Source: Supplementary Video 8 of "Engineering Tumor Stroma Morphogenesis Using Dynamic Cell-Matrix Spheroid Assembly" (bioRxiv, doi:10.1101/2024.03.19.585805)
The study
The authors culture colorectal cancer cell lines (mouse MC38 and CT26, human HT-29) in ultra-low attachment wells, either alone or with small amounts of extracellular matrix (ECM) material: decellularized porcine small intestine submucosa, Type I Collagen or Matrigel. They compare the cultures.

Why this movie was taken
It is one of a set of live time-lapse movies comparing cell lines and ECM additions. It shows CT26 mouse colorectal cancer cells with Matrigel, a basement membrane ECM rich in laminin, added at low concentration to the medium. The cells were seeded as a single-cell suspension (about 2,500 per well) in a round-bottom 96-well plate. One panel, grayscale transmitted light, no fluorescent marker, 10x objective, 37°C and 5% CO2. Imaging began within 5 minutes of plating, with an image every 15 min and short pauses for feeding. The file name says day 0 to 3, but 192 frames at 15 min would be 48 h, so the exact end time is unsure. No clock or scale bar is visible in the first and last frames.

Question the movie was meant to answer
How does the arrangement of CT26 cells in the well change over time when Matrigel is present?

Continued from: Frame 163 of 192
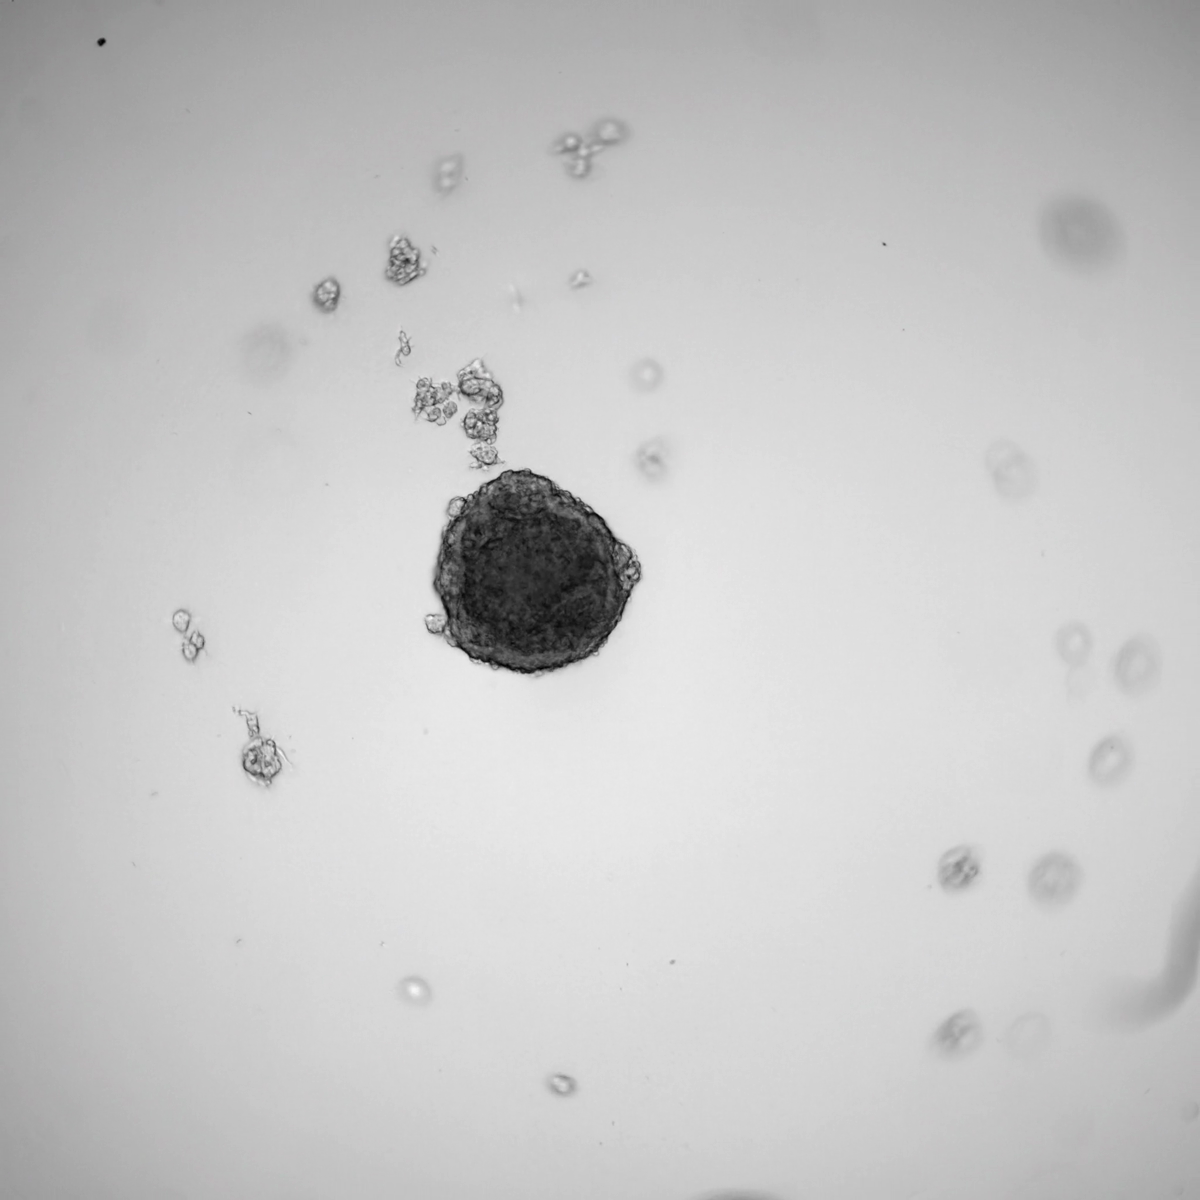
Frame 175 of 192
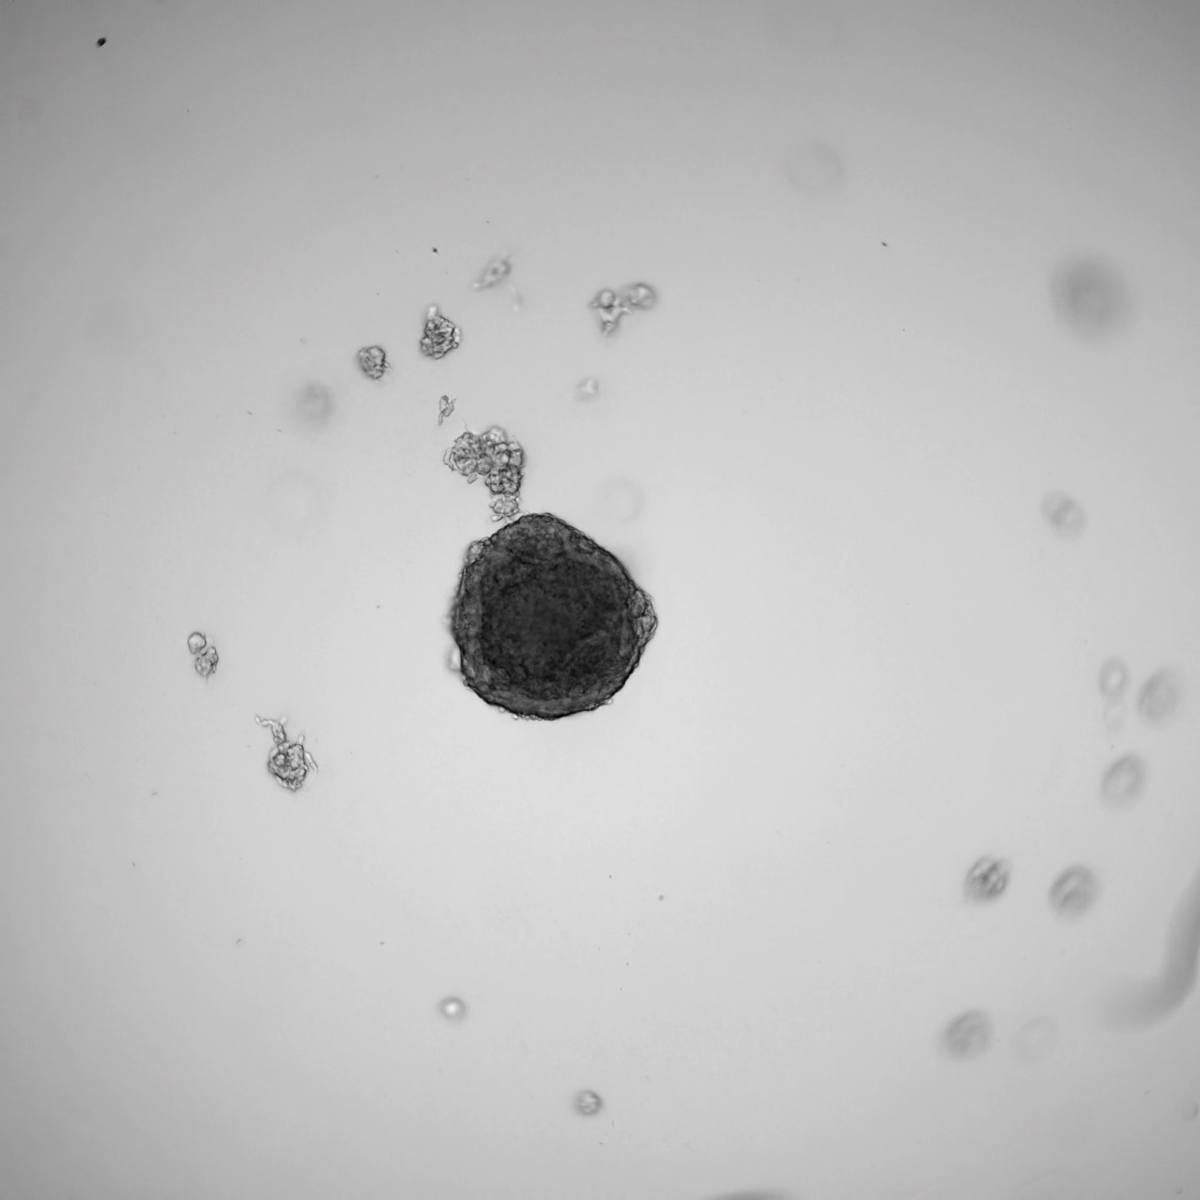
The upper CT26 satellites join into one compact cluster and arrive at the spheroid, while the whole group keeps travelling. The cells beside the chain merge with it during the first hour or so, closing the gaps between them. The chain then shortens, probably as cells pull inward and enlarge their contacts. Its lowest cell now appears to touch the spheroid's rim without yet spreading into it.

The spheroid moves about a quarter of its diameter downward and slightly right over 3 hours, but not evenly: after the surge it nearly stalls for an hour, edging slightly left, and then speeds up, covering most of the distance in the last two hours. Such stop-and-go travel would fit tension building and releasing in an unseen matrix, though slow, changing flow remains possible. Upper satellites move fastest and crowd together, left ones lag slightly behind the spheroid, and right-hand ones still drift outward.

The lower left satellite bears a bent strand and several spikes, possibly protrusions gripping matrix. The docked upper-left cell flattens into the rim and the right-hand wedge broadens slightly: absorption continues, without visible spheroid growth.

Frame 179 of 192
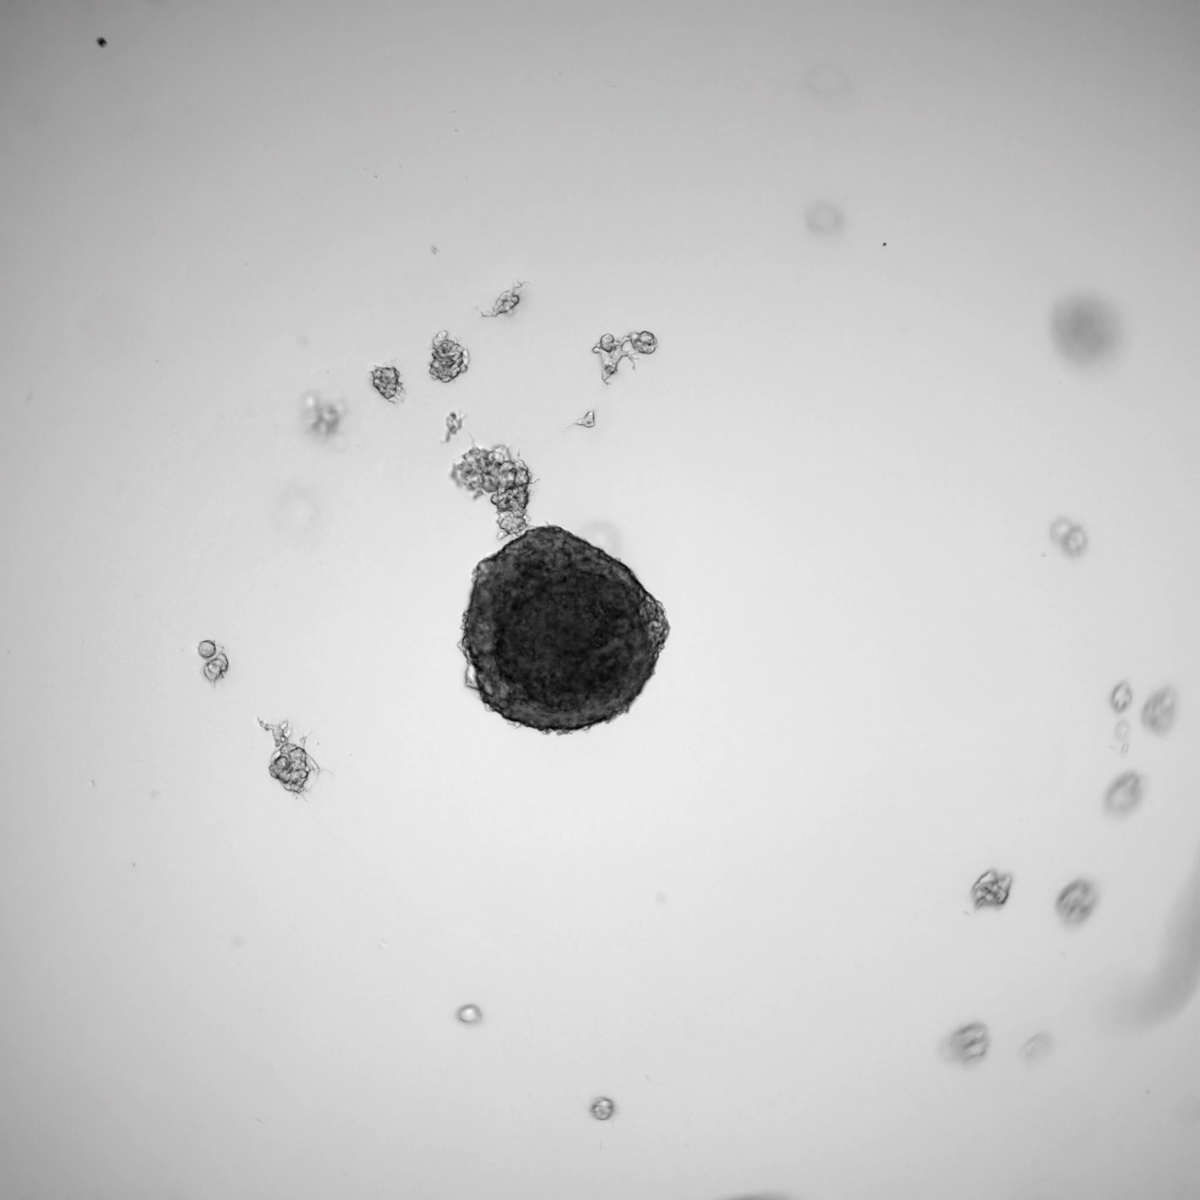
The upper CT26 cluster now behaves as part of the spheroid. Its lowest cell keeps the same place at the rim as both move downward and slightly right by under a tenth of the spheroid's diameter in an hour, which strengthens the case for docking. The narrow column persists and shortens only slightly, so binding again outpaces absorption. The upper-left docked cell blends further into the rim, while the right-hand wedge remains.

A focus change sharpens the outlying satellites, revealing fine processes at both ends of an elongated upper cell, points on a smaller one and thin links within the upper-right group. Many probably existed already. Integrin-based protrusions gripping unseen Matrigel could produce these shapes, though trailing matrix strands are possible.

Upper satellites still descend faster than the spheroid, the upper-right ones fastest. The lower pair moves right, while right-hand cells move mainly downward, with little outward drift. This sheared motion still allows slow flow or a deforming matrix.

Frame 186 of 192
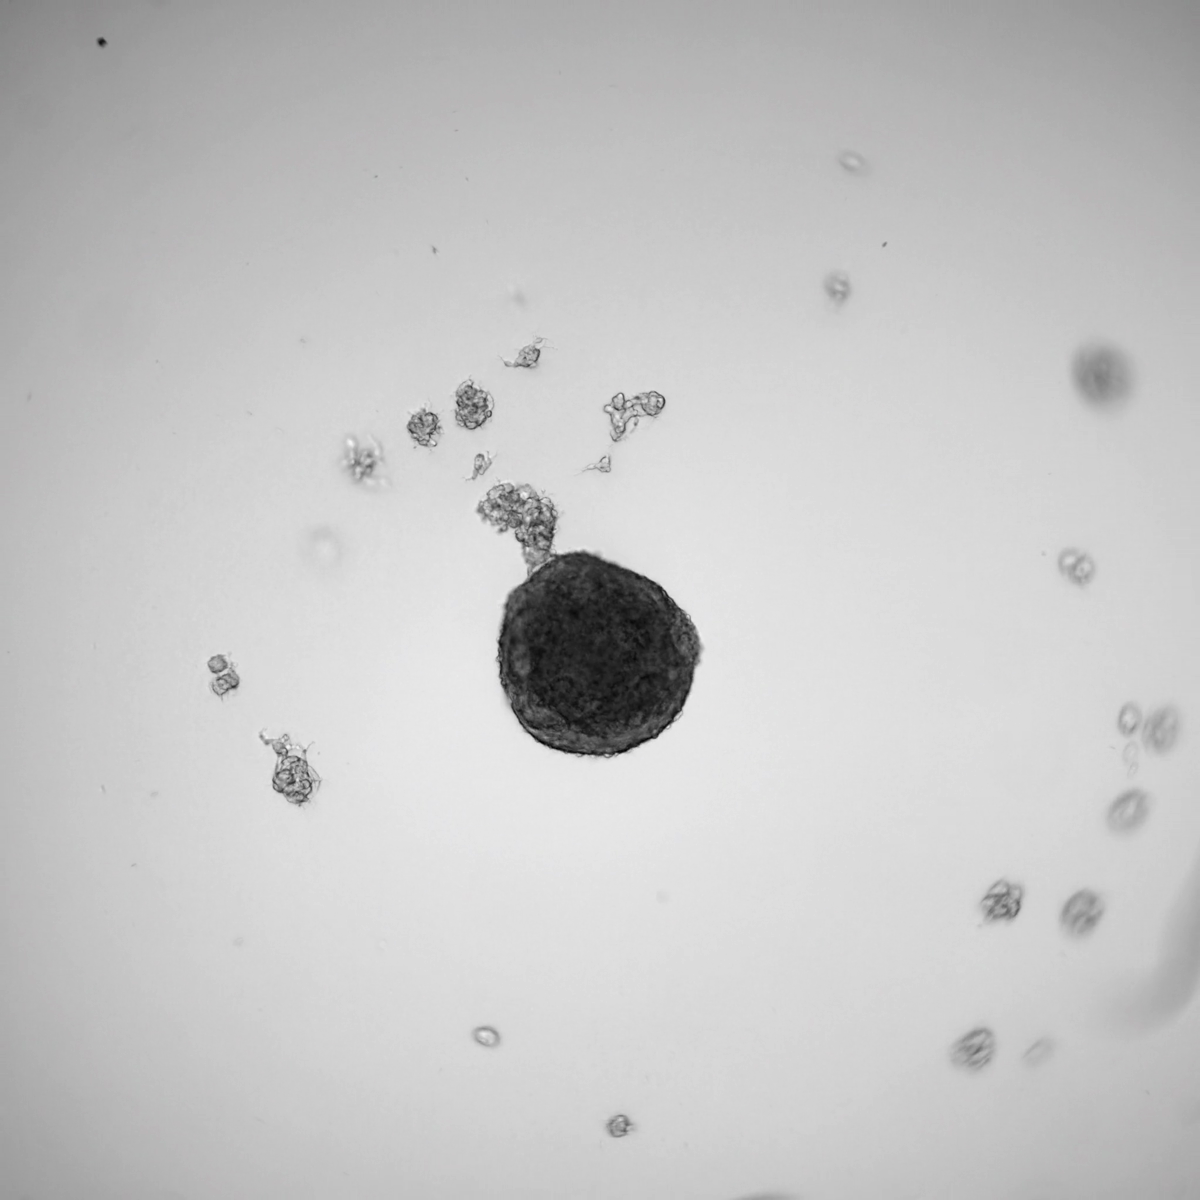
The CT26 spheroid and its docked cluster stay bound while their shared transport changes direction. The spheroid moves about a fifth of its diameter in 105 minutes, first mainly downward, then almost purely rightward in the last 45 minutes. Upper satellites share the early descent, the highest ones fastest, then nearly stall while the spheroid keeps going. The attached cluster lags too, and in the last hour the rim pattern turns counterclockwise by about 5 degrees, so the column tilts and shortens slightly without detaching. The contact therefore bears some strain, probably through cell–cell adhesion other than E-cadherin, which CT26 lacks [PMC11079191], or integrin–matrix bonds, while cell tension draws the column in. Differential motion weakens the idea of everything riding one rigid matrix sheet; sheared flow, a deforming matrix or rolling of the spheroid remain possible.

The right-hand wedge sinks nearly flush and pale cells at the lower-left rim become inconspicuous, probably by neighbour exchange, though rolling could hide them. The spheroid is rounder but no larger. The upper-right group tightens slightly along its links, whereas the left satellites fall farther behind.

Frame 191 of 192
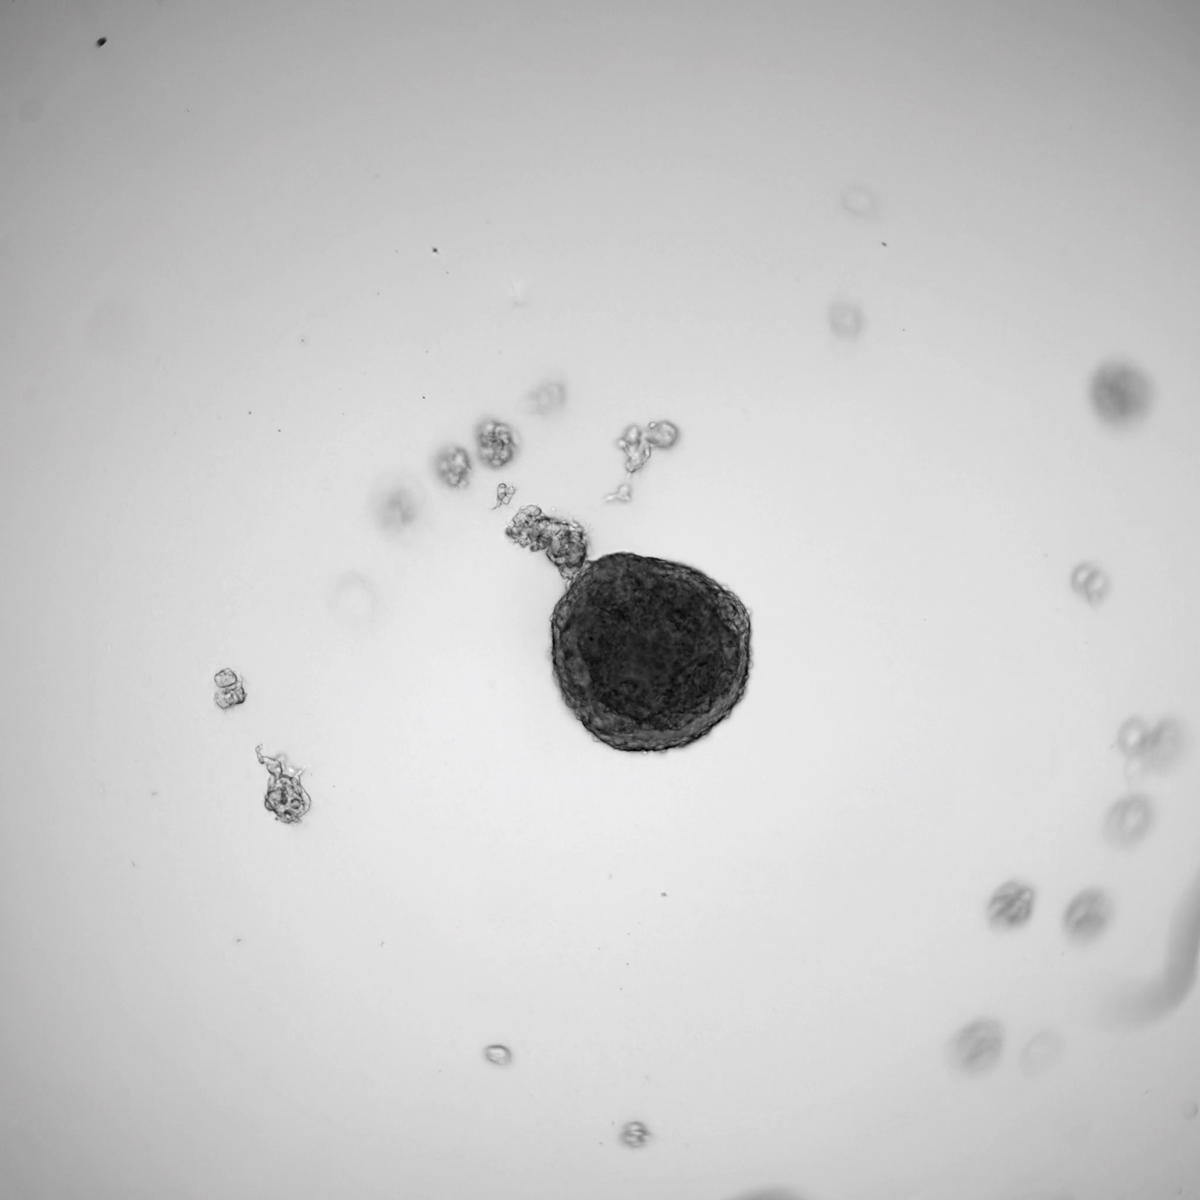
The CT26 spheroid probably turns as it travels, carrying its docked cluster round with it. Over 75 minutes it moves about a quarter of its diameter, almost purely rightward. The cluster's base, the right-hand wedge and a pale patch on the left rim all shift counterclockwise by about 10 degrees, as parts of one rigid body would. This suggests turning, as well as lag, helps tilt the column; the cluster's junction broadens slightly, probably as cells enlarge their contacts.

Upper satellites resume descending and move right, so their stall was temporary. Left satellites scarcely follow, and one drifts slightly away, its hooked strand still extended. Such uneven motion suits sheared flow or a deforming unseen matrix; lower focus blurs many satellites, so their shapes cannot be compared.

Near two days by frame count, the cells have formed one compact, non-invading spheroid with a partly fused cluster and scattered satellites. It is no larger; Matrigel's contribution still needs the matrix-free comparison.

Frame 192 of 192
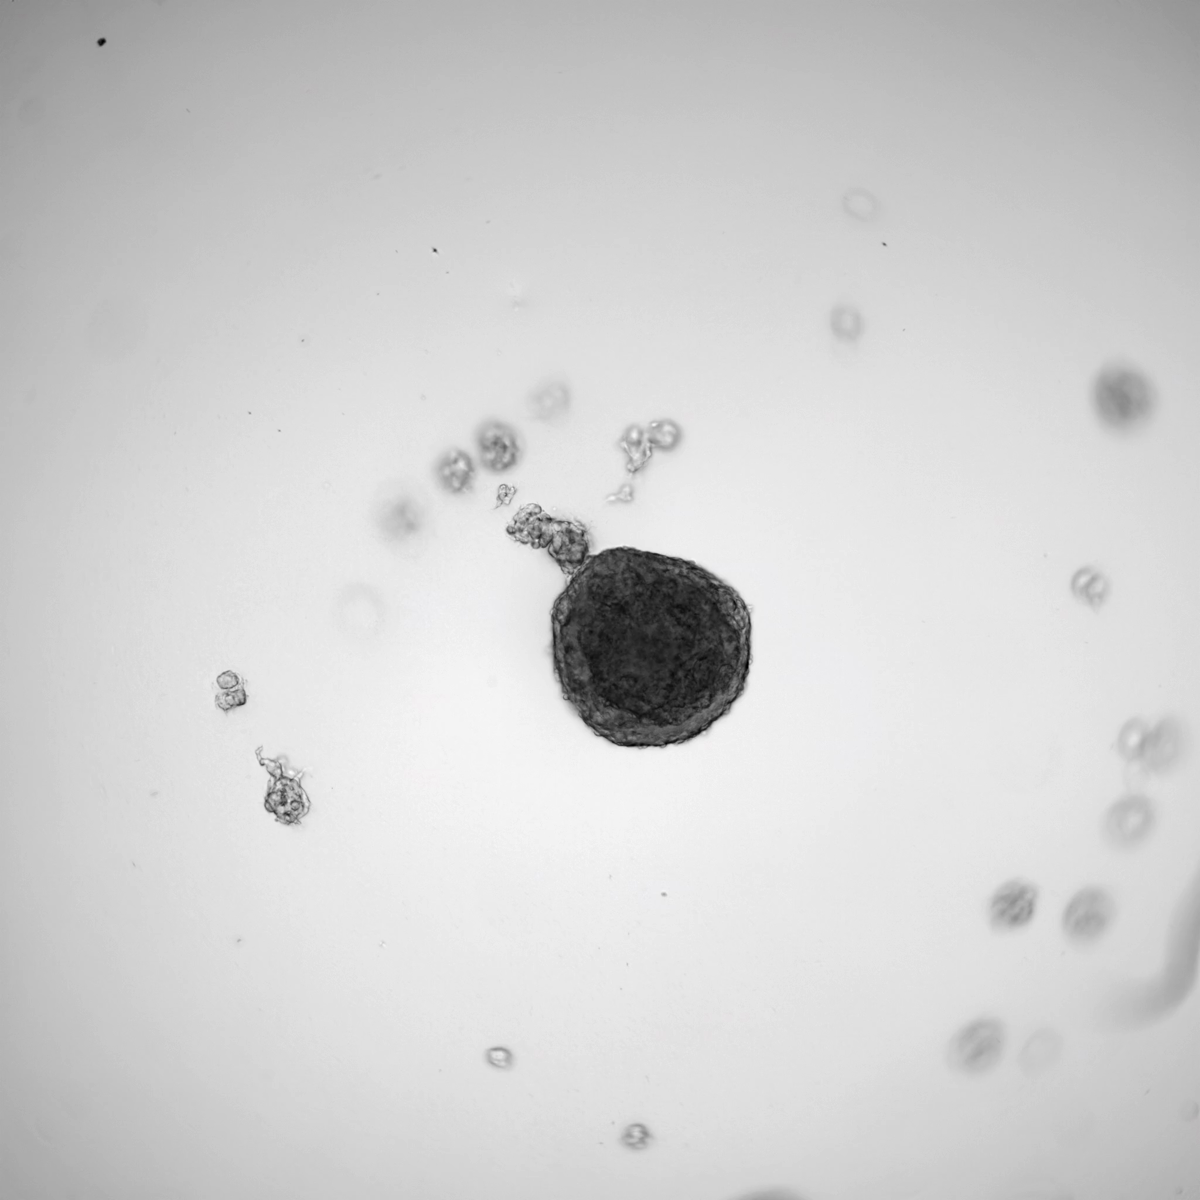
The CT26 spheroid and its docked cluster hold their arrangement through the final 15 minutes, while the rightward drift pauses. The spheroid edges upward by only 2–3% of its diameter as most satellites creep slightly down and right and the specks stay fixed. Such opposed motion argues against everything being carried one way, but so small a step cannot separate sheared flow, a deforming unseen matrix or slight rolling. No further turning is clear, so the rotation I proposed did not visibly continue.

The spheroid presses marginally toward the cluster, narrowing the notch between them, yet the column keeps its own lobes and outline. Its bonds therefore probably hold, while the neighbour exchange needed for full absorption is too slow to see here. The lower-left satellite keeps its hooked strand without shortening it. The movie thus ends with fusion unfinished and no cells visibly invading from the rim.

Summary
CT26 cells build a spheroid by gathering, sticking and then slowly rearranging. Round single cells collect near the well's low point within about 1 h, probably mainly by gravity, and bind on contact into a lacy network. The network contracts by about 2.3 h and its holes close by 4 h, probably through cortical actomyosin tension and widening adhesions. From about 7 to 10 h the angular mass rounds into a smooth spheroid, as neighbour exchange would allow.

From 10 to about 48 h, satellites converge, dock and are absorbed, small ones faster than large ones: binding repeatedly outpaces fusion. The spheroid and satellites also travel and change direction, at times in surges, probably through unseen matrix, though flow is not excluded. The last satellites form a column that docks by about 43.5 h and remains only partly fused. The spheroid's diameter rises by about half between 7 and 48 h, mostly before 33 h.

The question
With Matrigel present, CT26 cells go from dispersed singles to one compact, nearly round spheroid with a partly fused side cluster and scattered satellites. Frames 1–5 show gathering, 10–19 contraction and hole closure, 28–41 rounding, 65–121 docking, absorption and growth, and 175–192 unfinished fusion. No invasion from the spheroid is visible.

The matching matrix-free CT26 movie suggests what Matrigel changes. Without matrix, cells first settle into an even disc, holes close only by about 10 h, the mass rounds by about 22–26 h, almost no satellites remain and the spheroid then stays in place. With Matrigel, cells cohere sooner and compact by 10 h, but leave many satellites and a wandering spheroid. Each is a single well, so differences in seeding or handling could contribute. The matrix cannot be seen, and the movies do not identify the adhesion molecules; CT26 cells lack E-cadherin [PMC11079191].

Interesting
First, the spheroid grows by about half in diameter, perhaps three- to fourfold in volume if round, while darkening. Docked satellites look too small to supply this. The matrix-free spheroid, with almost no satellites, also widens by about a quarter from 14 to 48 h, and isolated satellites enlarge without visible mergers. Proliferation is probable (moderate to high confidence); EdU labelling and mitotic inhibition would test it.

Second, the spheroid wanders over about its own diameter while fixed specks stay put, whereas the matrix-free spheroid shifts by only about 2%. In the movie with submucosa matrix, whole cell fields move outward as a ring. This favours cells contracting and tearing a matrix layer over flow (moderate confidence), as carcinoma cells do on Matrigel, depending on myosin II [PMC6834294]. Fluorescent laminin, passive beads and blebbistatin would test it.

Third, satellites carry fine processes from about 11 h (frame 45 on), later spikes and hooked strands, while the spheroid rim stays mostly smooth. Small groups may grip matrix while spheroid cells favour cell–cell contacts, though strands could be trailing matrix and focus varies (low to moderate confidence). Live F-actin and laminin imaging, with β1-integrin blockade, would test this.

